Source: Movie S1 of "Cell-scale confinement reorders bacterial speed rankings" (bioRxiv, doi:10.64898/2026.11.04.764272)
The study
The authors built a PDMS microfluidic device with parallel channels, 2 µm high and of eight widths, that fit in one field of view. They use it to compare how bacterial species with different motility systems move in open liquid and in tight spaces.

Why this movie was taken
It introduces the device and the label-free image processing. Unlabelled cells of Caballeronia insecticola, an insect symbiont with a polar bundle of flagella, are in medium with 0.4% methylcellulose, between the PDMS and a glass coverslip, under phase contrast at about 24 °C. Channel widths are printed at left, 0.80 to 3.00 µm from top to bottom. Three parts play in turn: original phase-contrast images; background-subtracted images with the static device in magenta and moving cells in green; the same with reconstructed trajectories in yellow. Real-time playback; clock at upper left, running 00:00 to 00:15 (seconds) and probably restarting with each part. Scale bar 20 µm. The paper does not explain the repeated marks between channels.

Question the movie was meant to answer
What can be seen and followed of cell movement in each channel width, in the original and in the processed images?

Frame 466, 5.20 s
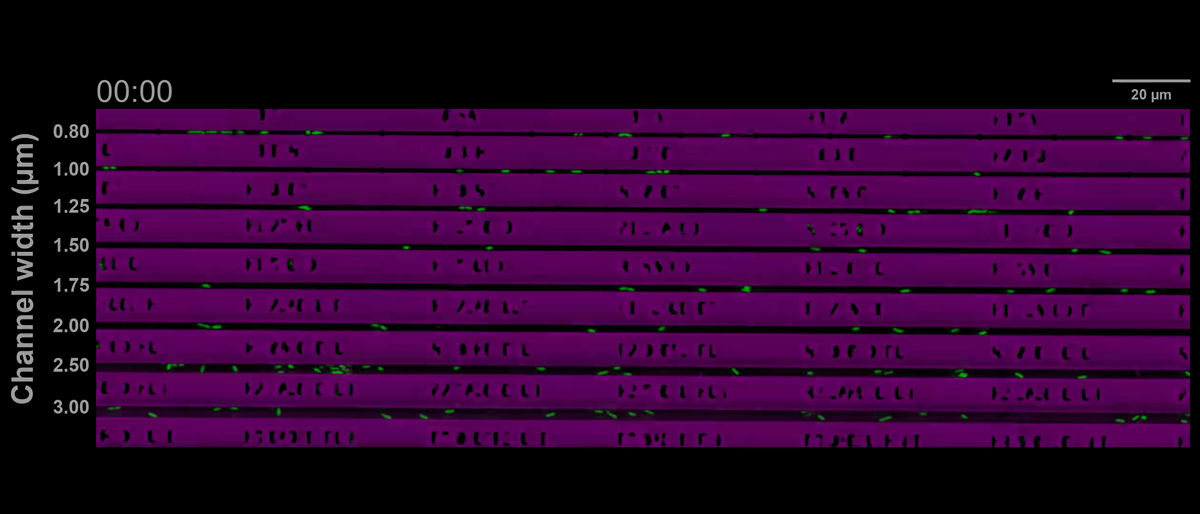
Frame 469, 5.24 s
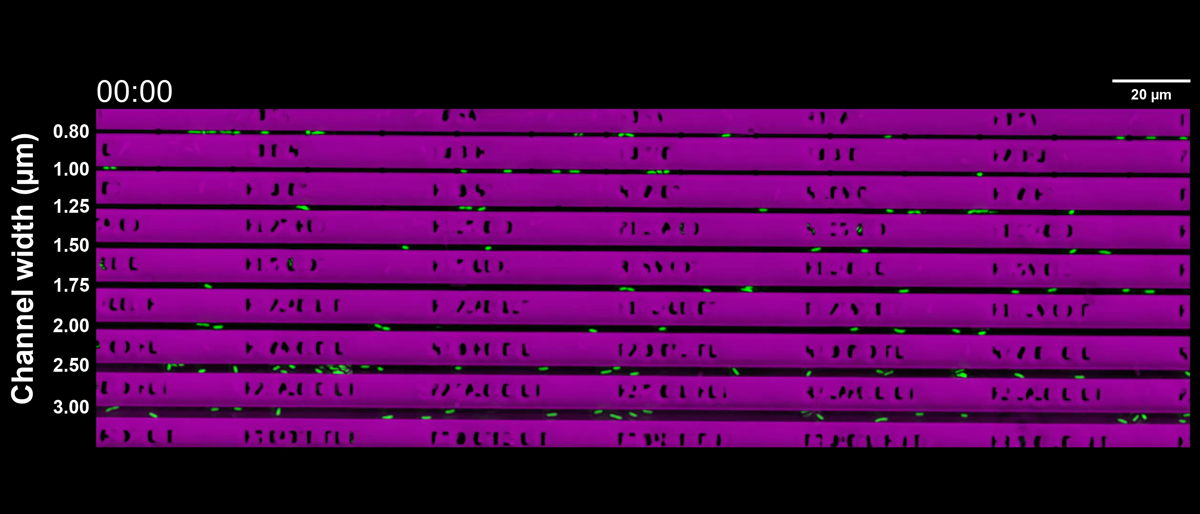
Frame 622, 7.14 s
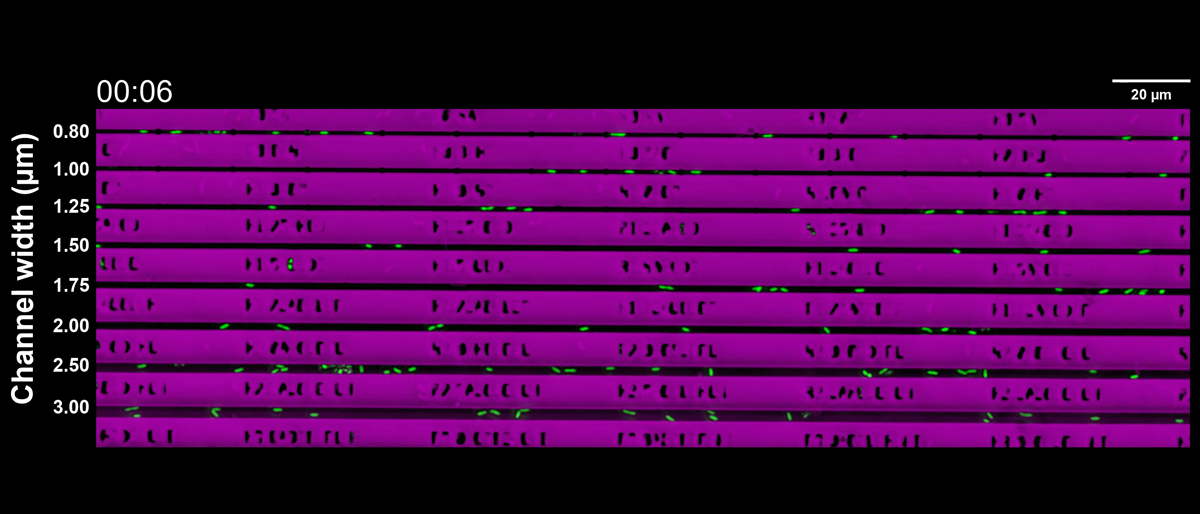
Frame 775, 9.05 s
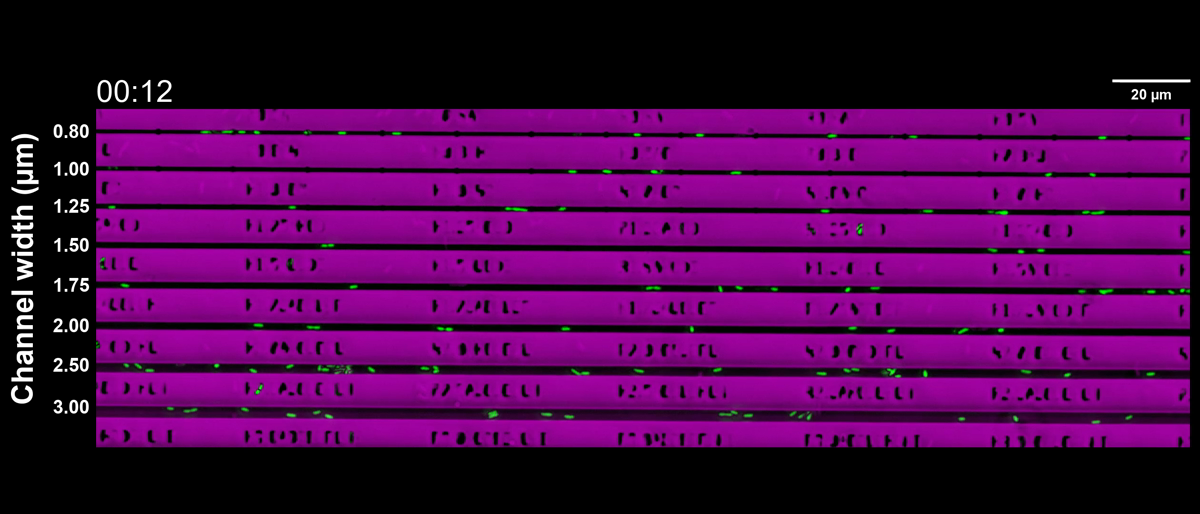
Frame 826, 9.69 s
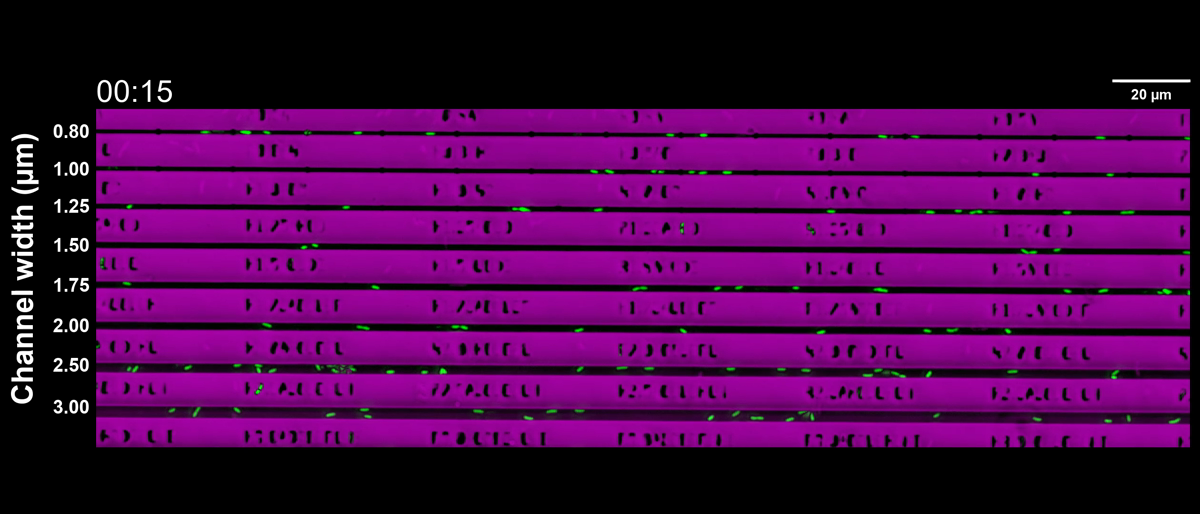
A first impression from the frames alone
The cell that runs forward, backs up slowly and advances again looks like a persistent, hinged two-body doublet. The notes treat this reverser as one rod. In the close-ups it is two-lobed at nearly every sampled time, about 3-4 µm long. The lobes stay together for the full 15 s while the angle between them changes (V up, V down, straight). The pair travels forward about 13 µm, drifts back over several seconds, advances and slips back, ending near its start. A late-dividing cell or unseparated daughters would fit. If each outer pole carries a flagellar bundle, the two could cooperate during the fast leg and oppose each other during the slow one, an alternative to a push/wrap asymmetry in a single cell. The flagella are not visible, so this tug-of-war is a hypothesis. It also means the 5 versus 1 µm/s asymmetry should not be compared directly with the single rod in the 0.80 µm channel.

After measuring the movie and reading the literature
A two-celled swimmer shuttles, apparently rolling as it goes
One back-and-forth swimmer is a persistent two-lobed body, most simply two cells still joined; its changing bend fits a kinked body rolling as it swims better than a working hinge, but the rolling, and whether the two cells pull against each other, are untested.

Most cells in this recording are single rods a little over 2 µm long. The shuttling swimmer in the 1.75 µm channel is different, as the reader said. In 120 of 120 sampled time points it is one 4.2 µm body with a waist, in raw phase contrast as well as after processing. It does not separate or change length in 15 s. Two daughters not yet parted is the simplest account, though no septum can be seen. One other clear body of this kind travels in the 2.00 µm channel: 2 among 58 long tracks.

Whether it is hinged is not settled. I could not see a full turn, its sense, or flagella. The bend swings both ways about straight and is two-sided in Movie S1 (kurtosis -1.33), as the projection of a rolling kink would be. The second pair agrees (-1.4) and two clean single rods do not. In Movie S2, the same recording at 12 samples/s, the bend holds near rest and alternates quickly in fast travel. Body counter-rotation is textbook knowledge. Several results pull the other way. The Movie S2 kurtosis is only -0.62; at 1-3 µm/s the bend is as steady as at rest; flips go on near rest with little travel; the second pair's flip rate is not monotonic with speed; and the overall correlation with speed is weak (0.22-0.28). I therefore put rolling at 65% and a flexible hinge at 30%.

The tug-of-war remains untested. The quoted 5 versus 1 µm/s shrinks to mean legs of 3.5 and 2.3 µm/s, peaks 6.1 and 4.3. The paper gives 4-5 µm/s for unwrapped and 3-4 µm/s for wrapped single cells, so a second bundle is not needed for a difference of this kind. The pair reverses 0.33 times per second, like 42 single-rod tracks around it. In bipolar Helicobacter suis, opposed bundles slowed cells and in some instances stopped body rotation; here flips continue on the backward leg, but opposed bundles could lower speed and rotation together.

The text and figures I opened do not discuss pairs or body roll; Fig. 2e appears to plot this one as a single cell. Figs 1, 3, S1, S2 and S4 were not opened. The practical caution stands: a joined pair should not be compared with single rods unnoted. Faster imaging with stained membrane and flagella would show whether the kink is fixed through a turn, and which pole drives each leg.

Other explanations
Source of the bend change: a flexible or two-state hinge bent by thrust, 0.3. It can also give a bimodal, speed-linked bend; only constant length and the similar amplitude in each state lean against it.
Source of the reversals:
1. One bundle switching (push/wrap or push/pull), 0.5. The paper's unwrapped 4-5 and wrapped 3-4 µm/s are near the peaks here, but no flagella are visible.
2. Tug-of-war of bundles at both outer poles, 0.2. For: two cell bodies, several speeds, stops, and bend flips near rest with little travel. Against: leg asymmetry only 1.5-fold and a reversal rate like single rods. Backward bend flips continue, whereas in H. suis opposed modes some cells did not rotate. Opposed bundles may lower speed and roll together, so the test does not exclude it.
3. Two bundles switching together, 0.15. No direct evidence.
4. Flow, wall contact or other, 0.15; not separately tested.
Two independent cells: below 0.03 (120/120 with constant length). Image artefact of the waist: rejected in raw images (120/120).

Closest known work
Nearest opened: PMC6158295 (passages), bipolar Helicobacter suis with a bundle at each pole. Same: body rotation read from the changing projection of a rigid shape, speed per rotation, and slower opposed modes. Differs: one bipolar helical cell with visible flagella, not a joined pair in a channel.
PMC12820085 (opened; keywords for division, doublets, reversal and body rotation matched nothing): C. insecticola passing 1-µm passages by wrapping; same organism and confinement.
Abstracts only: PMC5711944 (P. putida bundle pushes, pulls or wraps), PMC7332011 (C. jejuni opposed flagella), PMC10866024 (bodies counter-rotate).
Left as new: only that 2 joined pairs of this species swim in such channels and one shuttles, with a bend usable as a possible roll gauge. Four searches found no such report; a limited search.

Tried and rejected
- Subtraction artefact: rejected in raw phase, 120/120.
- Handedness of roll from bend and tilt: no lagged correlation.
- Single roll frequency: no sharp peak.
- Independent repeat in S2: same recording.
- Unusual reversal rate: not above single rods.
- Other long objects as bend controls: mostly overlapping or unstable in length; only 2 clean rods, shorter than the pair, so the control is small and not length-matched.
- Circular-shift test: no shift reached the observed value, but the shifts are not independent, so I give no small p-value.
- Equal travel per turn as evidence of one propulsion mode: dropped, since intervals are wide (1.2-1.9 and 1.2-3.2 µm) and the count assumes rolling.

